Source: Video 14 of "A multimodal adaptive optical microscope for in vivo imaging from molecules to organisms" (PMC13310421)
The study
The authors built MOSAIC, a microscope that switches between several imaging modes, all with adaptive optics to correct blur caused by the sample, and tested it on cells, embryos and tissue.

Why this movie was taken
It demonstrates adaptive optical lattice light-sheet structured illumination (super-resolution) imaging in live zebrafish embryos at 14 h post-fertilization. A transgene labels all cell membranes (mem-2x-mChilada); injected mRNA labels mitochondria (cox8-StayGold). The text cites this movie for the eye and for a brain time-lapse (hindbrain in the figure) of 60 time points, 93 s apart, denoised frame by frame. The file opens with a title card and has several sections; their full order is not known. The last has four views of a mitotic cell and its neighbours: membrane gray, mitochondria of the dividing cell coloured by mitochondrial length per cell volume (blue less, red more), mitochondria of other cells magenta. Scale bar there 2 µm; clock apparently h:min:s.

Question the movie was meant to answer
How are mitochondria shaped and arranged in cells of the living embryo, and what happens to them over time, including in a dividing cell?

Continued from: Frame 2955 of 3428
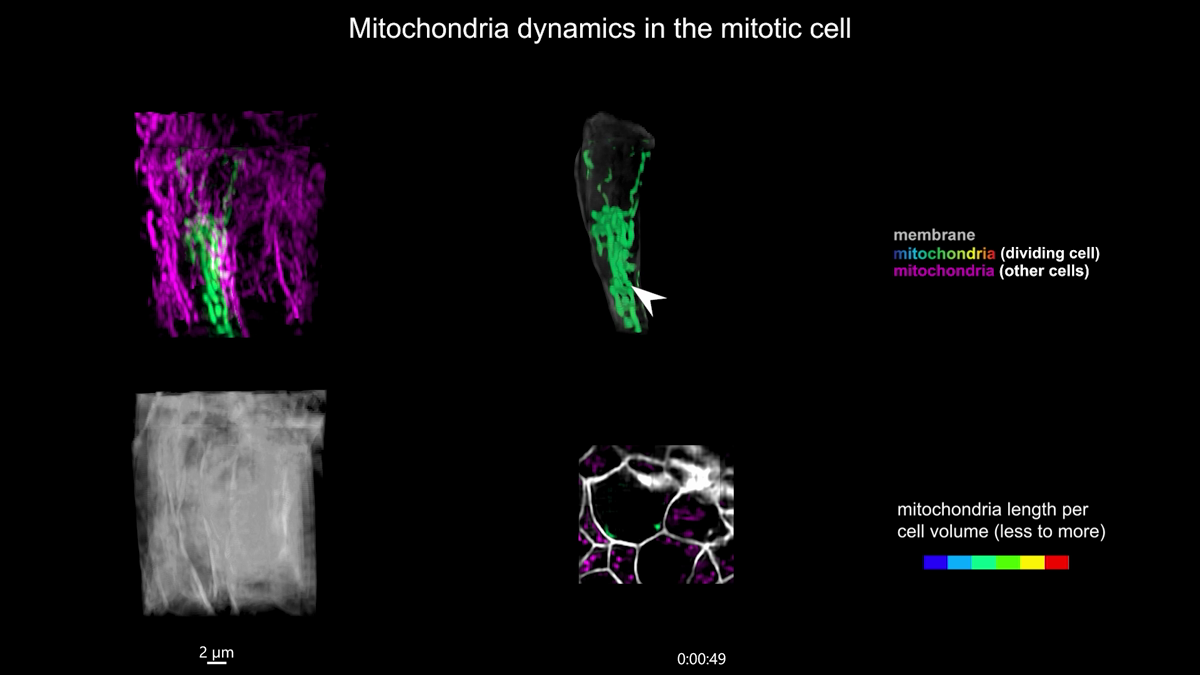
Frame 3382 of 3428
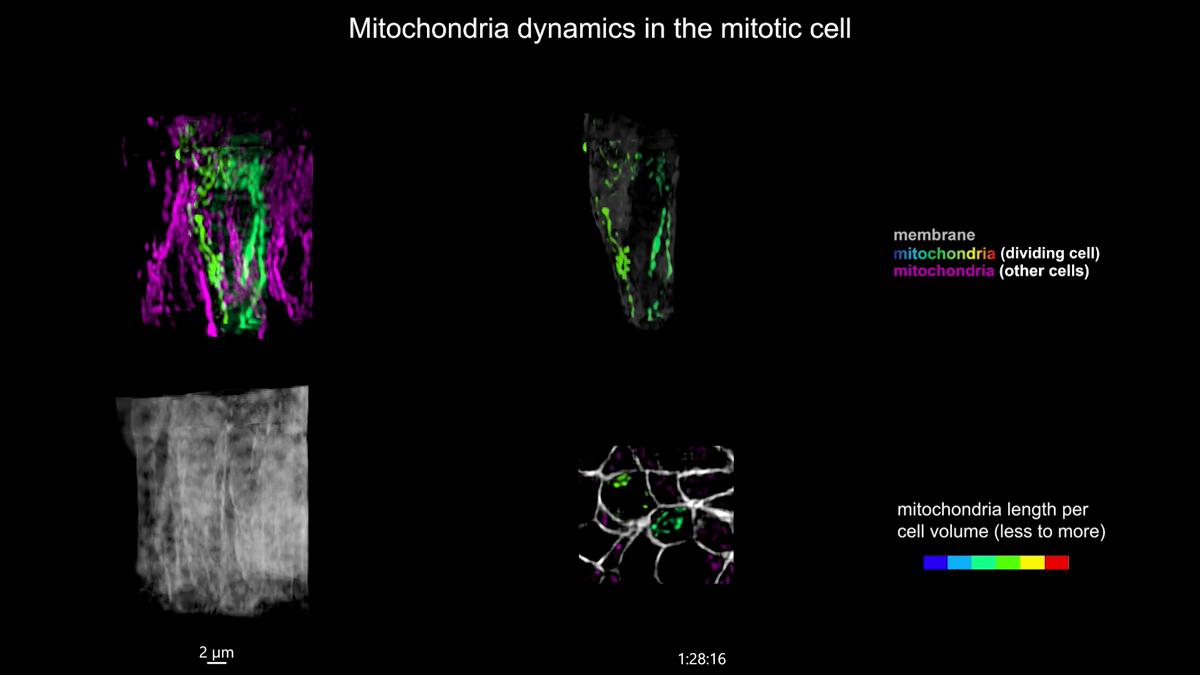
The neuroepithelial cell completes a division: it rounds, cleaves, and its daughters become columns again. It withdraws its narrow end, shortening from about 23 to 18 µm by 0:24:14 and 14 µm by 0:30:24, while its mitochondria gather below the clear space; at 0:45:11 it is a ball 12–13 µm across, probably shaped by cortical actomyosin and internal pressure. The bundle breaks into short clumps and grains scatter through a formerly empty cross-section. Loss of microtubule tracks and Drp1-driven fission could both contribute.

The furrow then cuts along the column's axis: the cell is two-lobed by 0:47:38, and by 0:50:06 a partition separates side-by-side daughters, with mitochondria close to both faces of it. Both inherit a share. The daughter on the side of the mother's last taper sends out a process by 0:51:20, which reaches the column's base by 0:55:01 with mitochondria inside; its sister follows by about 1:03:35.

The mother stays on the third ratio step throughout. By 0:53:48 the process-bearing daughter scores on the second step and its sister upper-middle, then the lower moves up one step by 1:08:28. Unequal inheritance followed by regrowth or fusion is possible, as are changing volumes and detection. At 1:28:16 that daughter holds long parallel strands again; its sister has one thread, clumps and beads.

The timing matches the earlier marked cell, so both views probably show this same division.

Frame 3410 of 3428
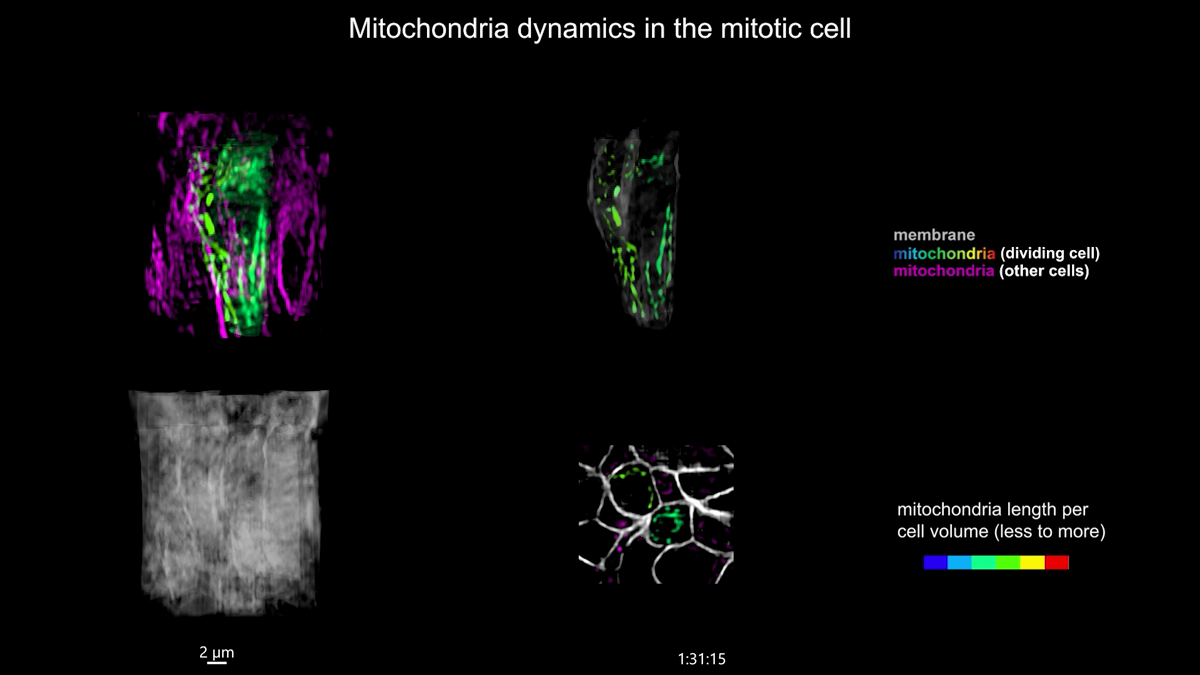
The two daughters keep their separate, columnar forms but have not settled into identical mitochondrial layouts. In one, the long strands persist along the narrow part. In the other, the continuous-looking thread of 1:28:16 gives way by 1:29:57 to plump segments higher up and short pieces lower down. Drp1-driven fission could do this within minutes, but so could threads moving or being seen from another angle.

In cross-section, this daughter's mitochondria spread from a corner cluster into an arc of grains along two sides of the cortex. The dark core they border, probably the nucleus, was already there at 1:28:16, so the organelles, or the level of the cut, have shifted rather than the nucleus having newly arrived.

It still scores slightly higher in length per volume than its sister. A neighbour's mitochondria now frame an elongated clear space, probably a nucleus. After 1:29:57 nothing visibly changes despite the advancing clock, probably because one time point is held, so that stillness is not evidence of stability.

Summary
The 14 h embryo's brain neuroepithelium consists of tightly packed columnar cells. The nucleus probably fills each cell's broad part, and mitochondria run as long strands around it and into the narrow part, probably guided by microtubules. Eye-region cells, seen only at one moment, also hold long tubules. In the brain, this fanning tissue pattern lasts from 0:00:00 to 1:29:48, although single strands cannot be followed, so it probably reflects steady remodelling. Cells in the cleft above the columns are less stable: a large oval one loses its outline by 0:25:56.

One progenitor shows how the pattern is interrupted. At 0:00:49 it is a 23 µm column with aligned tubules. It shortens to about 14 µm by 0:30:24 and is a 12–13 µm ball with short mitochondrial clumps at 0:45:11. A furrow along the column's axis makes it two-lobed by 0:47:38, and a partition separates side-by-side daughters by 0:50:06, with mitochondria in both. One daughter sends a process to the column's base by 0:55:01; the other follows by about 1:03:35. At 1:29:57 one daughter again holds long strands while the other has mainly segments. Neighbouring cells accommodate the division without visible tearing.

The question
The movie answers the question partly. It is clear on arrangement: interphase mitochondria are mostly elongated and follow each cell's long axis around probable nuclei (frames 582–778 in the eye, 1254–1856 in the brain), and the brain's tissue-scale order persists (1884–2332). For division, frames 2797–2845 show rounding and splitting in place, and 2955–3410 show aligned strands giving way to clumps, cleavage, both daughters receiving mitochondria, and incomplete recovery of long strands. Individual fission and fusion events and the mechanism are not resolved, and nothing shown measures Drp1 activity or respiration. Only one division is followed closely, so how typical it is remains unknown.

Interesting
First, the daughters begin with different mitochondrial length per volume (0:53:48), and the lower one moves up a single step of the scale by 1:08:28. This could be unequal inheritance followed by regrowth or fusion, or volume and segmentation; because the scale is stepped, the real change may be small. In chick neuroepithelium, a daughter inheriting fewer mitochondria than its sister consistently becomes a neuron [PMC12706016]. Measuring mitochondrial and cell volume separately across many divisions, while tracking daughter fate, would test whether that applies here.

Second, interphase neighbours differ widely in this ratio. Of the four isolated cells, the highest and lowest scorers are similar in size, yet the highest shows clearly more strands, so cell size alone does not explain the spread. Cell-cycle stage, clonal mRNA inheritance or detection could each contribute. A stable mitochondrial transgene combined with a cell-cycle reporter would separate these.

Third, the dividing cell withdraws its narrow end as it rounds, and a process reappears first on the daughter at the side of its last taper. In human forebrain, neuroepithelial cells retract the basal process and both daughters regrow one, whereas radial glia keep it through mitosis [PMC5290330]. Here, late regrowth by the second daughter suggests true retraction at least for that cell, but the first daughter may have inherited a process too thin to segment. Whether the narrow end is basal is also unproven. My confidence is low to moderate; sparse membrane labelling with apical polarity and DNA markers would decide, and would show whether mitochondria remain in the process.

